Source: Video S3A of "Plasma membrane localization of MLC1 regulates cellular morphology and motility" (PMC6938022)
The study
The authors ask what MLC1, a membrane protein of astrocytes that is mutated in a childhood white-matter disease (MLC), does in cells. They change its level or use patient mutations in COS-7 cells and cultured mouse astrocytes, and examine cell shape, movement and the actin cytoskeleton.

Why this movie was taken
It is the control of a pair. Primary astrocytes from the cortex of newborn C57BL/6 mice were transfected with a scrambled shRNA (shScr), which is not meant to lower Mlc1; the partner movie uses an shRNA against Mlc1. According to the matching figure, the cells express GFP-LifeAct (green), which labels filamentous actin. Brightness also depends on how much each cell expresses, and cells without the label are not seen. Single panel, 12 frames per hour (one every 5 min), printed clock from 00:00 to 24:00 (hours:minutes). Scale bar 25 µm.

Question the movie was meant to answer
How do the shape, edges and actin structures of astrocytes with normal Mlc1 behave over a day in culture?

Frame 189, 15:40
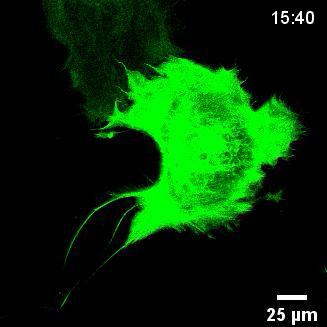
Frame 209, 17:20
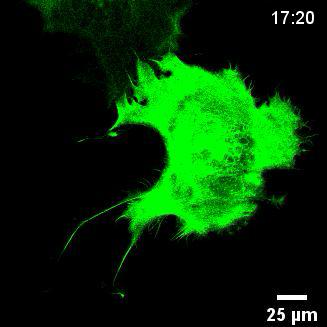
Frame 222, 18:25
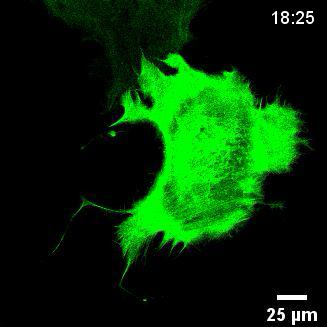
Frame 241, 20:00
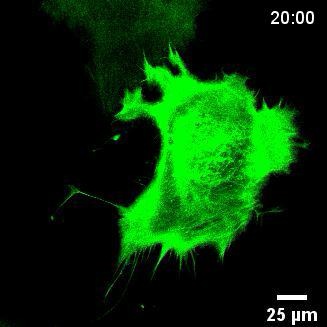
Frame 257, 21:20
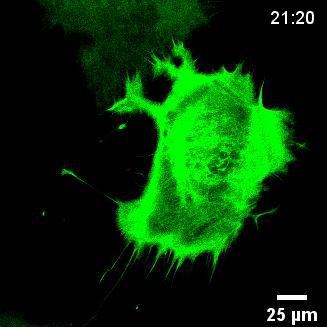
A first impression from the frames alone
A sharply bordered dense actin mass slides out of the far lobe over the astrocyte, although no second cell is seen entering there. Seen: from about 14:20 a nearly straight border divides the far lobe from the honeycombed body. The lobe becomes uniformly dense by 20:00. After about 20:50 a dense, round-fronted mass spreads from it along the flank, most of its 20 µm advance coming by 22:25. By 24:00 it covers the flank and saturates the signal, without honeycomb texture. No labelled cell is seen crossing into the lobe; the bright edge that appears beyond it at about 13:15-15:05 leaves again. Inference: either a second labelled astrocyte was stacked there for many hours and is now sliding over or under the first, or one cell is moving its thick cytoplasm, perhaps with the nucleus, away from the neighbour while its arms stay there. The first reading would change every shape and area measurement made on 'the cell'; the second would be a polarity reversal. The background explains neither.

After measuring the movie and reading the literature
Dense actin front fills an astrocyte's flank
Late in a day-long film of one astrocyte, a bright, sharply edged actin-rich zone spread about 27-35 µm inward across the cell's flank while most of the zone's interior was not carried along with its edge, so it looks more like a region filling or thickening than a body sliding, but whether one cell or two are involved cannot be settled from this film.

What cannot be tested comes first. With one clipped green channel, no nuclear or membrane dye and no z-stack, this film cannot show whether one cell or two are involved. The overlay test I could run, looking for the body's pattern beneath the mass, failed against a shifted control. Everything below is one event in one cell; the single comparable movie shows none.

A moving bright boundary is really there. Between about 20:30 and 24:00 its inner edge moves 27-35 µm across the flank, fastest before 22:30. A flank area with no near-saturated pixels at 20:00 is 93% near-saturated at 23:00. It is the film's largest interior brightening, 1026 µm2 in two hours; the knockdown partner's largest is 325 µm2. Frame splices do not explain it, and sharpness is steady while it moves.

The description needs correcting. The straight border of 14:00-18:00 forms because the body side dims, not because the lobe brightens; the lobe had become dense earlier, while shrinking. Nor does the mass visibly slide. Chosen landmarks move less than 2 µm. An unselected grid is messier: 14 of 26 patches stay within 1.7 µm over the fastest hour. Yet none of the 26 moves down the flank by more than 1 µm, and only one, on the border itself, matches the front's leftward step. The newly covered zone widens by a few micrometres. The outer margin does not advance and partly retracts. An earlier bright episode that I had counted as a repeat was a band along a retracting margin.

The likeliest reading is one cell whose actin-rich cortex or cytoplasm thickens inward from a dense lobe and rim (about 50%, inference). The lobe is traceable from the first frame, no cell enters, and displayed signal gained by the mass roughly equals that lost elsewhere, though clipping makes this weak. A second astrocyte stacked before filming is a serious rival (about 30%): the edge is sharp and body vacuoles vanish in place, as under a sheet. Focus or clipping (12%) and true polarity reversal (8%) are less likely.

The paper does not report it: its figure stops at 01:20, and its text calls control membranes 'somewhat static'. Edge-pinned actin fronts are known in fibroblasts. What is left as new is one unreplicated astrocyte example. Unclipped z-stacks with nuclear and membrane dyes would decide.

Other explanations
1. A second labelled astrocyte already stacked at the lobe before frame 1 spreads an edge over or under the first (about 30%). For: sharp straight border; in-place covering; slight widening of the new zone. Against: no entry seen; a rigid slide with the front is not seen in 25 of 26 interior patches, so only an edge could be spreading; no spikes on that edge. Overlay test r=0.62, shifted null 95th percentile 0.64: uninformative.

2. Cytoplasm with nucleus moving away from the neighbour, i.e. polarity reversal (about 8%). For: brightness shifts from the rest to the mass box. Against: the flank margin does not advance and partly retracts; no tracked nucleus. The dark oval in the mass lies where a dark oval already was.

3. Focus, optical section or clipping creates the front (about 12%). For: heavy clipping, one plane shown, edge gradients fall from 20 to about 11 between frames 209 and 249. Against: sharpness is steady during the front (edge gradient 10.5-12.7; body detail 8.9-10.0), the front travels laterally beside sharp detail, and no splice is seen (frame differences 4.3-6.8).

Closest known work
Nearest: PMC5481797 (opened in passages), fronts of actin in circular dorsal ruffles of NIH 3T3 fibroblasts, including wavefronts pinned at the cell boundary with unusually long lifetimes. Same: a travelling, persistent actin-rich front starting at an edge. Differs: a ruffle wavefront; here a filled zone remains. Left as new: one unreplicated example in an astrocyte.

PMC7463699 (opened in passages): dry-mass redistribution and reversal of protrusion in Rat2 fibroblasts. Same: mass redistributes within one cell. Differs: measured mass, spreading cells.

PMC9028504 (opened in passages): astrocyte branches rarely grow over others but, when they do, are not retracted. Supports the second-cell rival as possible. Differs: branched astrocytes with neurons.

PMC5396045 (opened in passages): STED-AFM of live migrating astrocytes, 2-3 µm thick; no such front in the passages read.

PMC6397297 (opened in passages): high Lifeact-TagGFP2 alters spread area and F-actin; a caveat for this very bright cell.

PMC6705860 (not opened, abstract): actin waves in crawling microglia.

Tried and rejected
- My earlier claim that the flank had a previous dense episode of the same kind: withdrawn; it was a band at a retracting margin.
- My earlier claim that landmarks were simply static: narrowed. Hand-picked landmarks were, but the unselected grid gave only 14 of 26 within 1.7 µm.
- Overlay regression: r=0.62 within the shifted null, slope 0.13 from clipping; uninformative.
- Displayed intensity budget: balanced but clipped.
- Border sharpness did not separate this movie from the partner.
- Whole-cell area after about frame 277 may merge with the dim neighbour; not used.
- Half-level front at y175-181 failed after frame 271. In a check outer-margin values near x=274 at frames 155-171 are an outlying spike, not the margin.
- Literature searches gave no direct match.

